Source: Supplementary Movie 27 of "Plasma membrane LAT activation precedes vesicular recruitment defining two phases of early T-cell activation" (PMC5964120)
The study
The authors film human Jurkat T cells activated through the T-cell receptor to ask how two pools of the signalling adapter protein LAT, one in the plasma membrane and one in intracellular vesicles, take part in activation.

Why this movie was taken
It looks at individual vesicles at a later stage of activation. The cell was dropped on a coverslip coated with stimulatory antibody against the T-cell receptor complex and imaged from about 5 min after initial stimulation, by lattice light sheet microscopy (fast 3D imaging with little photodamage). It expresses LAT-neon green (green) and Halo-VAMP7 (red, a vesicle protein). Single panel, side view of the cell; the coverslip side is apparently at the bottom. A small sphere (grey in the paper, yellowish here) marks one tracked VAMP7 vesicle; the line is its software-drawn track, coloured from blue (earliest) to red (latest). The clock runs from 00:00:00 to 00:03:10, apparently h:min:s. The magnification changes: scale bar 3 µm in the first frame, 2 µm in the last.

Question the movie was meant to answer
How does a single VAMP7 vesicle move in the activated cell, and how does the LAT signal around it behave over time?

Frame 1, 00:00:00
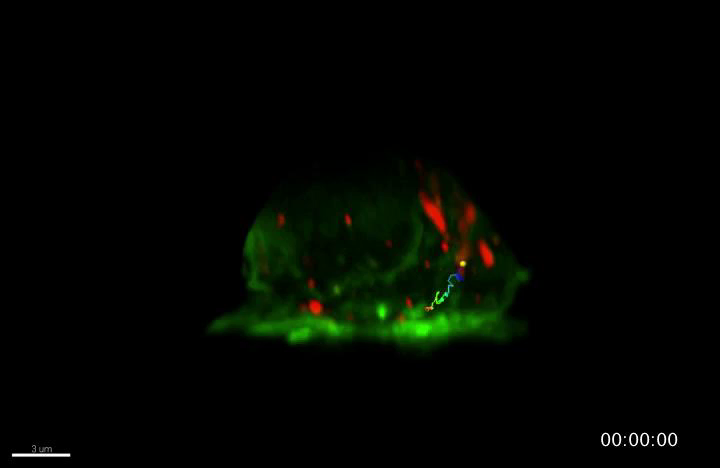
This Jurkat T cell has already responded to the antibody, flattening against the coverslip into a broad base with thin spread edges while the cell body stays domed above. LAT is a membrane-anchored adapter: once the receptor triggers the kinase ZAP-70, phosphorylated LAT gathers enzymes and adapters that drive calcium and Ras signalling. LAT is concentrated in the contact membrane, with brighter patches that could be signalling clusters or LAT-rich membrane packed close to the surface. Fainter LAT marks the rest of the cell outline and a curved internal boundary around a large dark region, probably the nucleus.

VAMP7 is a vesicle SNARE, a protein that helps vesicles fuse with target membranes; in other T-cell work it has been implicated in delivering vesicular LAT to the synapse. Here VAMP7 compartments crowd beside the presumed nucleus, perhaps near the Golgi and centrosome, with scattered puncta closer to the contact. The marked vesicle starts at the lower edge of that crowd, roughly 3 µm above the contact, with little LAT signal around it. Its track, drawn in advance, leads down to just above the LAT-rich base. The test is whether LAT changes around the vesicle as it approaches, and whether the vesicle then fuses or merely lingers.

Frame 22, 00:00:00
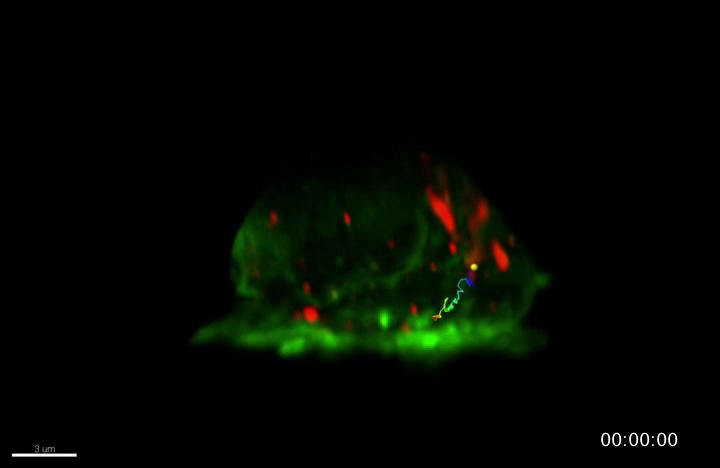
The cell has not changed: the clock is still at zero, and the apparent growth is only magnification of the same moment, so the T cell has neither spread further nor moved its vesicles.

The closer view does sharpen the starting state. The marked VAMP7 vesicle sits near the lower end of a diffuse VAMP7 extension from the crowd beside the presumed nucleus, with no distinct LAT accumulation around it. Near the contact, a compact LAT spot just above the membrane shows no obvious VAMP7, while several VAMP7 puncta nearby show little LAT of their own. At this instant, then, the two proteins mostly mark separate structures. The LAT spot could be a vesicle lacking detectable VAMP7 or a fold of the LAT-rich membrane; a still image cannot distinguish them. Any LAT rise around the tracked vesicle must be judged against this low baseline, and near the contact against bright surface LAT.

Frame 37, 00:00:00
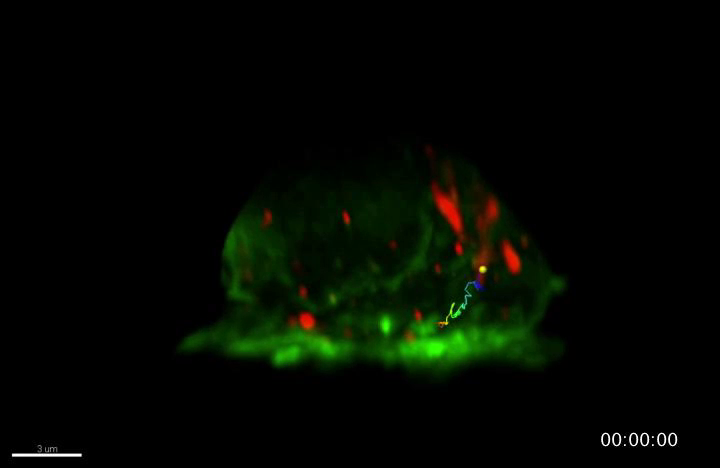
The T cell is still at time zero; only the magnification has increased, so neither the VAMP7 vesicles nor LAT have moved, and the low LAT baseline around the marked vesicle stands.

The larger view does make the vesicle's coming route easier to read. The precomputed track alternates compact tangles, including one near the start and one at the end, with straighter stretches toward the contact, which predicts a vesicle that jiggles in place between short advances. Its net path in this view is about 3 µm; spread over the roughly three-minute recording, that averages below 20 nm/s. Microtubule motors typically carry cargo at several hundred nm/s or more, so this vesicle probably spends most of its time paused, tethered or switching between motors, rather than on one continuous run. The track ends roughly 1 µm above the brightest contact LAT, so arrival near the membrane alone would not show fusion.

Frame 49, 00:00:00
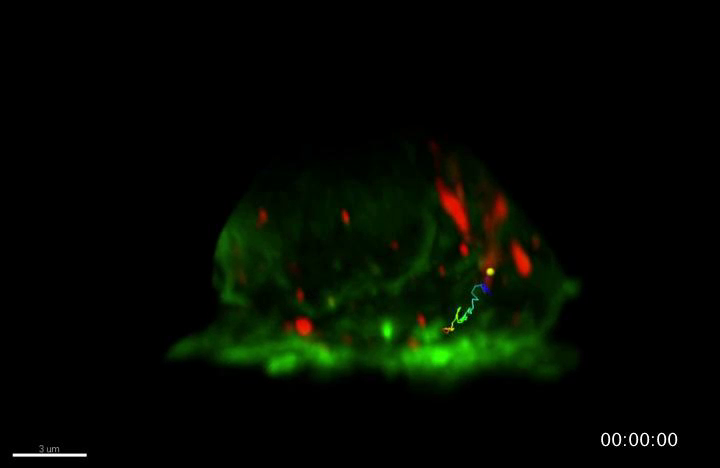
The T cell is still at time zero. The view has only been enlarged again, so VAMP7 vesicles and LAT hold the same relative positions, and nothing can yet be said about transport or fusion.

Two details refine the starting state. The diffuse VAMP7 extension just above the marked vesicle seems to contain a little LAT signal, so the low baseline should not be read as zero. Some VAMP7 membranes there may carry a small amount of LAT, or faint LAT at another depth may overlap them in this side view. Near the other end of the route, LAT forms a fainter raised patch above the bright contact layer, close beside the track's end. This could be folded surface membrane or LAT-bearing vesicles beneath it. A later LAT rise around the vesicle could therefore come from entering this existing LAT-rich zone, without the vesicle itself gaining LAT.

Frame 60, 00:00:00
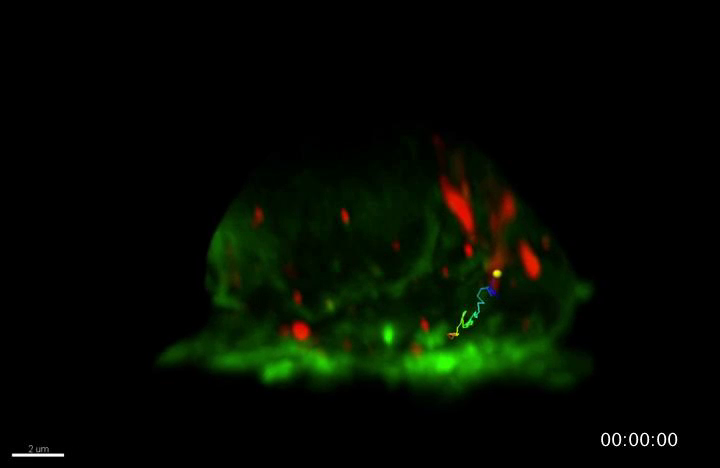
The T cell is still at time zero: the clock has not moved and every VAMP7 compartment and LAT patch keeps its relative position as the view enlarges. The marked vesicle has not yet left the VAMP7 crowd or gained LAT.

The time-coded track does suggest how the journey is divided. Its earliest part is bunched within about 1 µm of the start, the middle covers most of the descent, and the latest part is confined to a few tenths of a micrometre beside the raised LAT patch. The vesicle therefore probably lingers before leaving and again after arriving, perhaps held by tethers or by cortical actin near the contact. A persistent track also argues against rapid, full fusion on arrival, which would disperse VAMP7 into the surface membrane. The earlier estimate of under 20 nm/s describes net drift in this projection, so the vesicle's moment-to-moment speed could be considerably higher.

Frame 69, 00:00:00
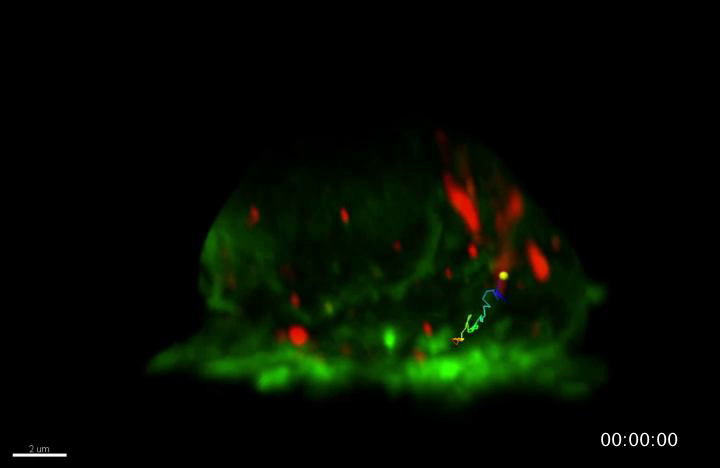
The T cell is still at time zero: the view is only slightly larger, and the VAMP7 vesicles, LAT patches and contact membrane keep their relative positions. No transport, LAT gain or fusion has occurred.

The starting state can be placed more exactly: VAMP7 signal continues for a further half micrometre or so below the marked vesicle, along the first part of the track. The vesicle may therefore still be part of, or pressed against, a longer VAMP7 compartment, such as a tubule or a cluster of small vesicles. If so, its first step could be separation from that membrane rather than motor-driven travel. Many VAMP7 structures here are stretched in a similar direction, however, so some of this length may be optical blur in the side view. Only later time points can show whether the vesicle moves away on its own.

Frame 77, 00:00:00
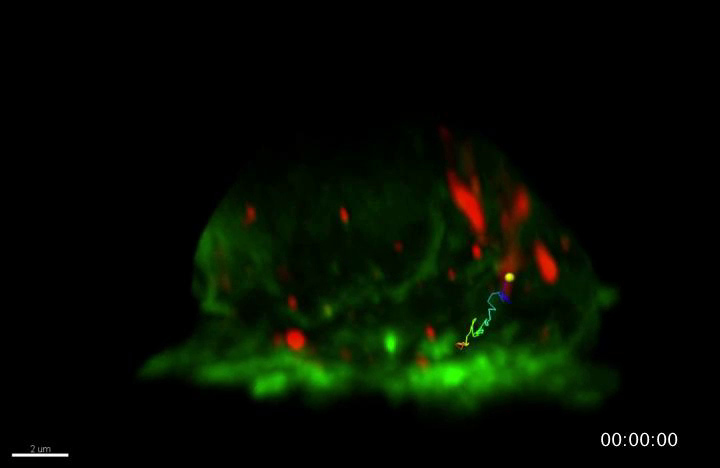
The T cell is still at time zero. Only the view has been enlarged, so the marked VAMP7 vesicle is still in contact with its VAMP7 extension, its LAT surroundings are unchanged, and no transport or fusion has taken place.

The closer view adds one detail to the journey the track predicts: the descent is not one-way. About four-fifths of the way down, after the mid-route tangle, the vesicle will apparently move roughly 0.6 µm back away from the contact before its last approach to the raised LAT patch. A reversal like this would fit a vesicle carrying both kinesin and dynein and switching direction on a microtubule, but changing filaments, loose tethering or movement of the surrounding cytoplasm could produce it too. The track alone cannot separate these, and small steps may partly reflect localisation error.

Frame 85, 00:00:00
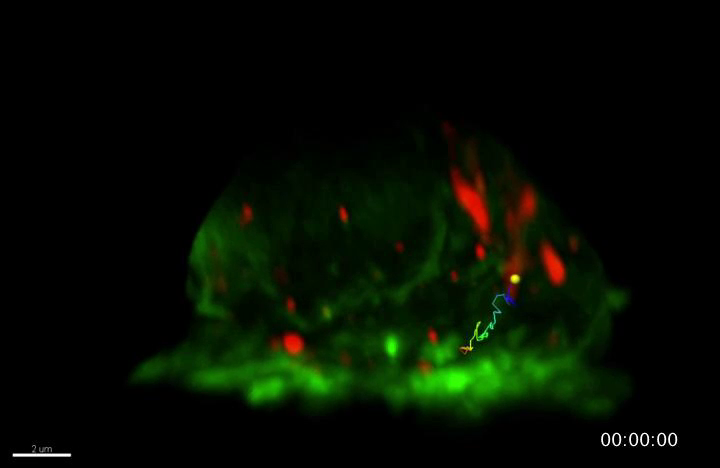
The T cell is still at time zero. Only the magnification has increased, so the marked VAMP7 vesicle has not left its extension, gained LAT or fused, and the cell gives no new evidence about transport.

The destination is not empty of VAMP7, however. Two VAMP7 puncta already flank the raised LAT patch, one at its upper edge and one nearer the contact membrane, each about 1 to 1.5 µm from the track's end in this projection. The marked vesicle may therefore be heading for a region where VAMP7 vesicles collect, perhaps held in the cortical actin or by tethers, although two puncta could be there by chance or lie at a different depth. They also serve as a useful comparison: if LAT later rises around the marked vesicle but not around these neighbours, proximity to the LAT-rich base alone would be a weaker explanation.

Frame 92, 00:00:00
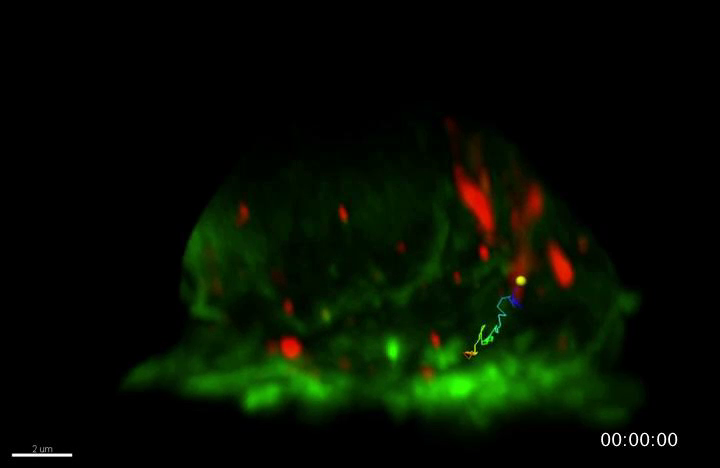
The T cell is still at time zero. Only the magnification has increased, so the marked VAMP7 vesicle has not moved, gained LAT or fused.

One small punctum elsewhere qualifies the earlier reading that LAT and VAMP7 mostly mark separate structures. In the cytoplasm below the presumed nucleus, roughly 2 µm above the contact and well away from the tracked vesicle, both signals overlap in one faint spot. This may be a vesicle carrying both proteins, which would mean that mixed LAT-VAMP7 compartments already exist at this stage, although two vesicles closer together than the microscope can resolve would look the same. It offers a rough picture of what the marked vesicle might look like if it acquired LAT. The drawn sphere hides the vesicle's centre, so any gain will have to be judged from signal around its edge, and from whether that signal travels with the vesicle.

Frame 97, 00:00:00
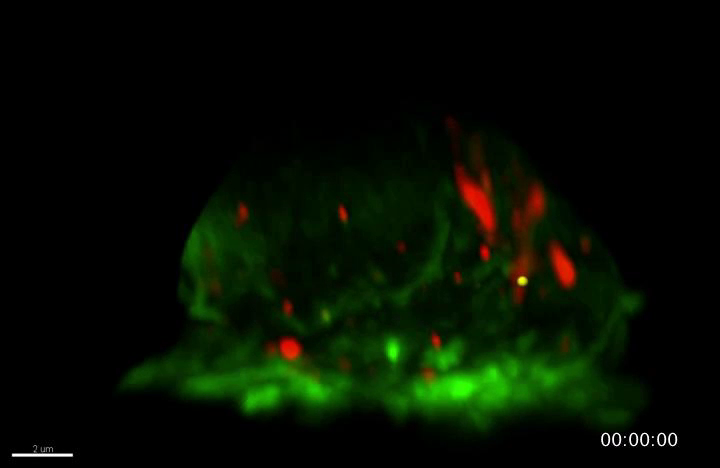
The T cell is still at time zero: VAMP7 vesicles and LAT hold their positions, and the marked vesicle has not moved, gained LAT or fused. Only the drawn track has been removed, exposing the cytoplasm the vesicle is due to cross.

This confirms that VAMP7 really does continue for about 0.7 µm below the marked point, as a short tapering tail that the earliest bunch of the track had overlain. The vesicle may therefore begin by jiggling along or beside this VAMP7 membrane, or the tail may itself be part of the tracked object, since the sphere sits slightly to one side of the signal. Beyond the tail, the route crosses cytoplasm with very little LAT, and no distinct VAMP7 punctum occupies its end point. A LAT rise in mid-route would therefore be more convincing as a change in the vesicle than one beside the LAT-rich base.

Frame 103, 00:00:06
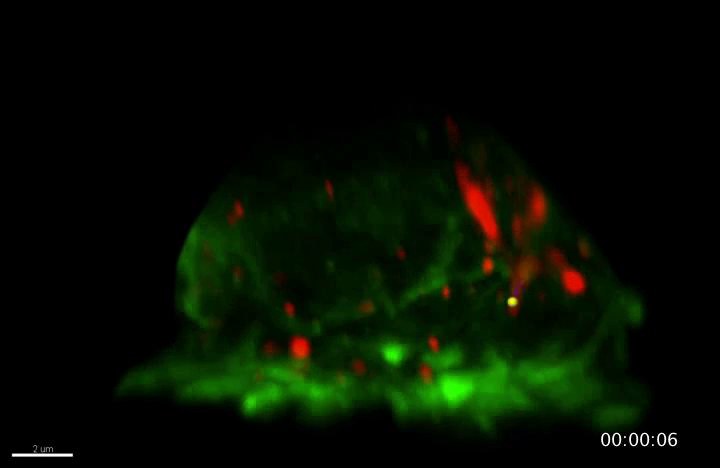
The marked VAMP7 vesicle has started toward the contact, but its parent membrane moves with it. It covers about 0.7 µm in 6 s, slowly at first, then at roughly 0.16 µm/s, well above the whole-journey average, as expected if short advances alternate with pauses. The lower end of the VAMP7 extension descends about half a micrometre over the same time, and VAMP7 stays continuous behind the vesicle. The vesicle has therefore not been seen to detach. A motor drawing out a tubule with the vesicle near its leading end would look like this, as would a file of closely spaced small vesicles. The faint LAT overlap stays with the upper part of the extension, and the vesicle shows no clear LAT gain.

The movement is not unique to this vesicle. A large VAMP7 compartment beside it drops about half a micrometre, rounds up and leaves VAMP7 behind, and two nearby puncta also descend, while another high in the cell moves away from the contact. With the cell outline steady, whole-cell drift is unlikely; motors on local microtubules or local cytoplasmic flow are both possible.

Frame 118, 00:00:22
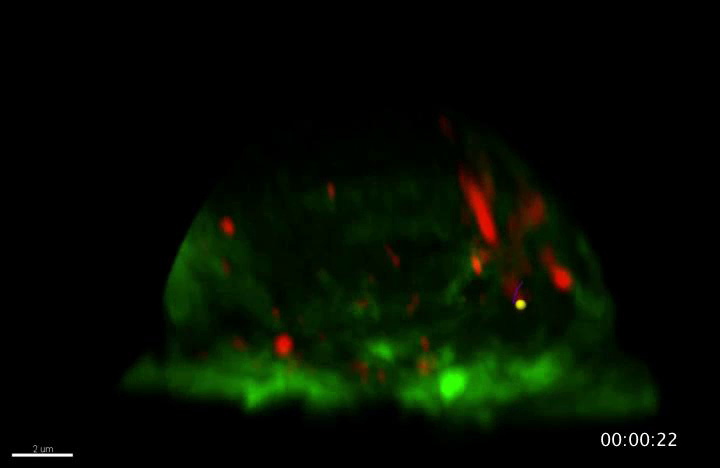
The marked VAMP7 vesicle pauses and then steps sideways, ending only about 0.3 µm from where it was 16 s earlier. For the first 10 s it stays within about 0.2 µm, while the lower end of its parent membrane draws back by about a quarter of a micrometre and the VAMP7 behind it thickens into a continuous column that ends at the vesicle. A stretched tubule recoiling would look like this. Around 16 to 19 s the vesicle moves about 0.3 µm off the column, then slips partly back as the VAMP7 behind it thins. Diffuse VAMP7 still borders it at 22 s, so separation is possible but not shown. Stop-start motion fits a tether or competing motors. No LAT gain is evident around it.

The cell's near flank draws in by roughly 0.5 to 1 µm, and the large VAMP7 compartment beside the vesicle shifts about 0.4 µm the same way, so cell reshaping probably explains much of that movement. A VAMP7 punctum beside the upper crowd now overlaps LAT, either as shared cargo or as neighbouring membranes. The compact LAT spot above the contact has dimmed by about a third, more than LAT overall, but fusion is only one possible explanation.

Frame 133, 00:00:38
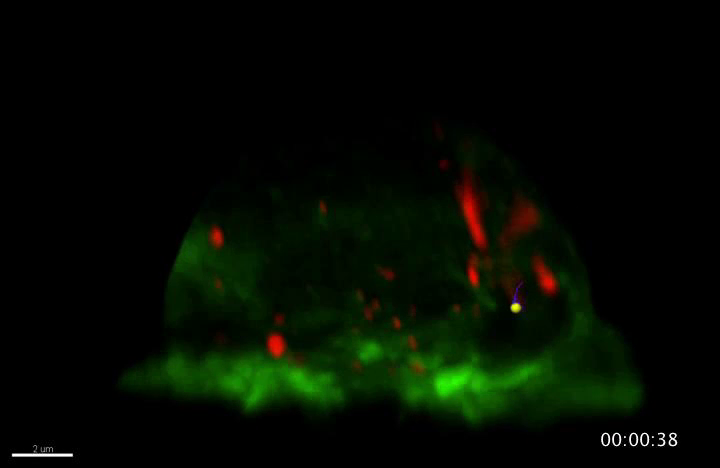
The marked VAMP7 vesicle is still held near its origin. It backs about 0.3 µm away from the contact by 28 s, against the diffuse VAMP7 column behind it, then descends about 0.4 µm by 38 s as that column thins. Returning to the same membrane suggests that the two are still linked: an elastic tether or opposing motors would both fit. A bordering VAMP7 compartment and the adjacent flank move inward by at least 0.5 µm, while the opposite flank barely moves, so the cell is probably reshaping locally and some vesicle motion may be passive.

The neighbouring VAMP7 punctum that overlapped LAT now looks mostly VAMP7 alone, with a faint LAT strand below it. Sorting could explain this, but separation of two overlapping membranes is as likely. That strand ends roughly 0.7 µm from the marked vesicle, which shows no clear LAT gain of its own. Below the vesicle, LAT now outlines a rounded LAT-poor region, perhaps a large organelle it must skirt.

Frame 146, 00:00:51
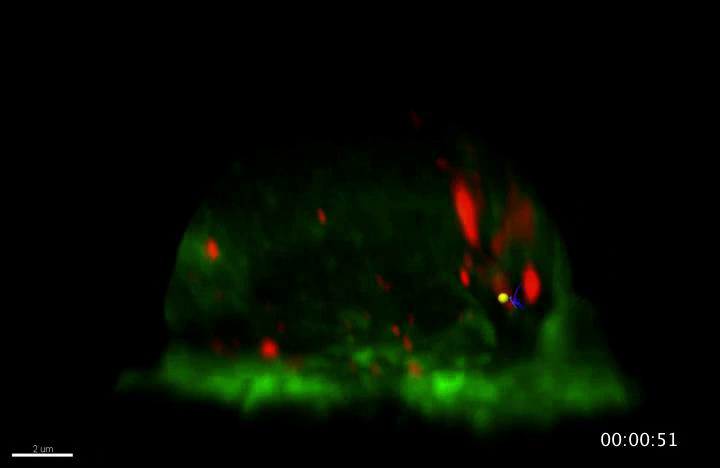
The marked VAMP7 vesicle is pulled back toward its origin instead of advancing. In the 3 s to 41 s it retreats about 0.4 µm, mostly away from the contact, and by 51 s it has slid a further 0.3 µm sideways at almost constant height. The sideways part may be passive, because the large VAMP7 compartment beside it moves about 0.5 µm the same way as the flank draws in. The upward part is its own: the other VAMP7 compartments around it stay level or sink slightly. The diffuse VAMP7 column behind it thickens until it meets the vesicle again, which supports an elastic link or repeated docking, though a minus-end motor such as dynein could also pull it back.

LAT membranes rearrange around it. The LAT strand extends and brightens toward the contact, while LAT thickens along the facing flank and the flank moves inward. The LAT-poor region between them narrows from about 3 to 2 µm and loses its rounded lower border, so my suggestion of a large organelle now looks weaker; a changing gap between membrane folds is as likely. The strand remains separate from the vesicle, which still shows no clear LAT gain.

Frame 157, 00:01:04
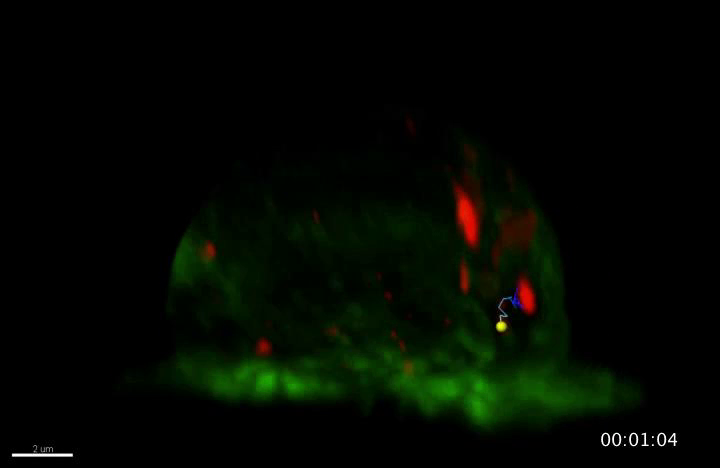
The marked VAMP7 vesicle now leaves the membrane it had rejoined and makes its largest net advance since the first seconds, about 0.9 µm toward the contact in 13 s. It descends until 57 s, shifts sideways with little progress to 60 s, then descends again. Neighbouring VAMP7 compartments sink by roughly 0.2 to 0.5 µm, so cell settling may explain part of this but not all; short motor runs broken by pauses are a plausible source of the rest. VAMP7 behind the vesicle shrinks to a faint, detached patch overlapping LAT, making separation more convincing.

A weak LAT patch appears just below the vesicle at 57 to 60 s but is not distinct at 64 s. This could be a brief encounter with LAT membrane or passing overlap, not clear cargo gain, especially since both signals dim overall by 64 s.

The flank's LAT-rich shoulder flattens into a thinner spread edge, and the LAT strand fades, consistent with continuing remodelling of membrane folds.

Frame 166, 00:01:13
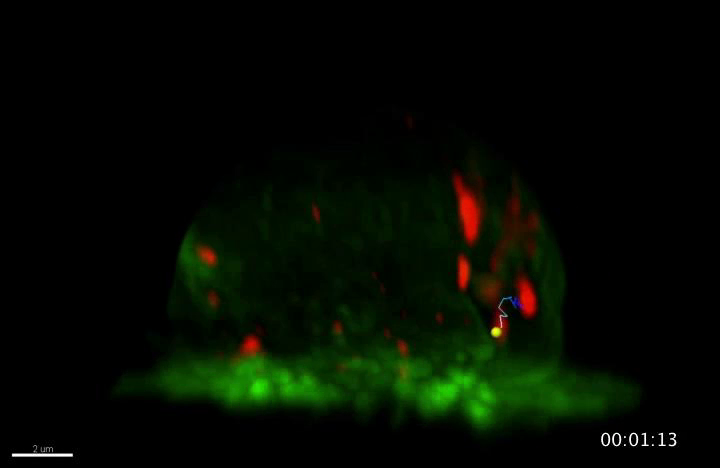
The marked VAMP7 vesicle slows almost to a stop after its advance, drifting only about 0.2 µm downward and sideways in 9 s, with no retreat. A tether, crowding or an idle motor would fit this pause. A short VAMP7 streak now lies beside and just above it, so VAMP7 membrane still accompanies it, perhaps as a small tubule or a second vesicle. A thin LAT line ends close by, but LAT does not clearly surround the vesicle. About 1.5 µm above, the LAT-VAMP7 patch persists, making shared cargo somewhat more plausible there.

Far across the cell, a VAMP7 compartment slides about 0.4 µm along the contact and by 73 s widens at its base where it meets LAT. This could be docking or clustering, but its VAMP7 persists, so full fusion is not shown. A new punctum brightens below the flank compartment, through budding or arrival from another depth. Both signals recover broadly from 67 s, so the dimming at 64 s was probably imaging rather than biology.

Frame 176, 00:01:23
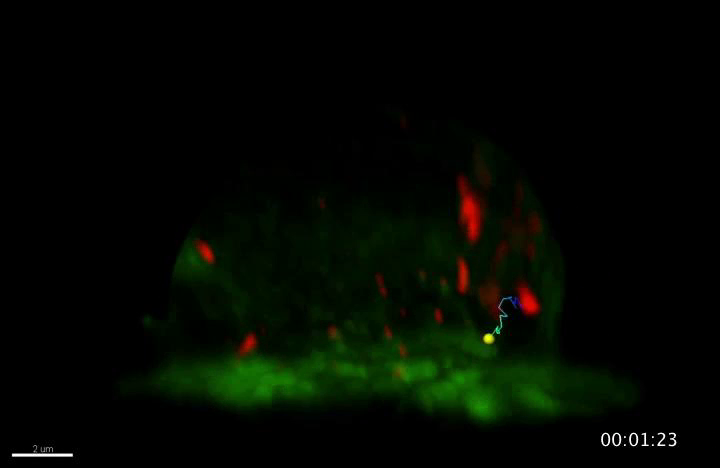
The marked VAMP7 vesicle ends its pause with a small retreat, then another step. It backs about 0.2 µm away from the contact by 80 s, then moves about 0.5 µm down and sideways in the last 3 s, as fast as its first quick step. The VAMP7 streak that accompanied it drops out at this last time point, just as both signals dip by about a quarter across the cell. One time point cannot tell whether the streak moved under the marker, shifted in depth or only faded with the general dip, and fusion is not shown. The vesicle now borders a raised LAT patch that was already there at 73 s, so it is entering LAT-bearing territory rather than clearly gaining LAT.

A neighbouring elongated VAMP7 compartment forms a lobe at its lower end at 76 to 80 s, then is a single body again as small puncta with mixed LAT and VAMP7 signal lie nearby. Budding is possible, but so is separate arrival. The compartment near the distant contact narrows again, weakening my docking suggestion. Contact LAT looks dimmer at 83 s, but VAMP7 dims too, so I would not infer cluster disassembly.

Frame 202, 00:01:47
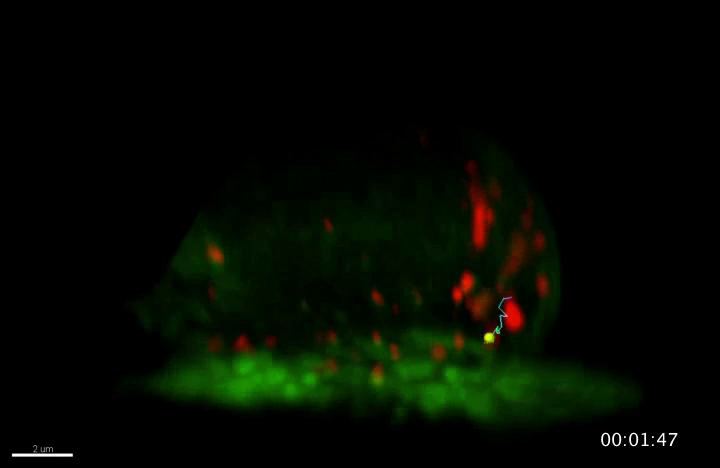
The marked VAMP7 vesicle has stalled at the upper edge of the LAT-rich zone, roughly 1 µm above the brightest contact LAT. It shuttles back and forth by about 0.2 to 0.4 µm, advances again by 104 s and ends almost where it was 24 s earlier. Tethering, cortical actin or opposing motors could all hold it there. The VAMP7 streak is back beside it from 86 s and does not follow its quick swing out and back around 89 to 92 s, so part of the shuttling is probably localisation error. VAMP7 around it then more than doubles at 96 s, with mixed LAT-VAMP7 signal just beneath, and is back to its former level by 99 s. In a single image this could be a brief encounter with a second vesicle or passing overlap; the LAT does not persist with it, so cargo gain is not shown.

Nearby, the elongated VAMP7 compartment becomes two-lobed at 99 s and remains two abutting bodies at 107 s. This strengthens the earlier fission suggestion, though two vesicles sliding apart would look similar. More VAMP7 puncta now line the top of the contact LAT layer, and one overlaps LAT at its lower side. This suggests vesicles are collecting near the contact, without evidence of fusion.

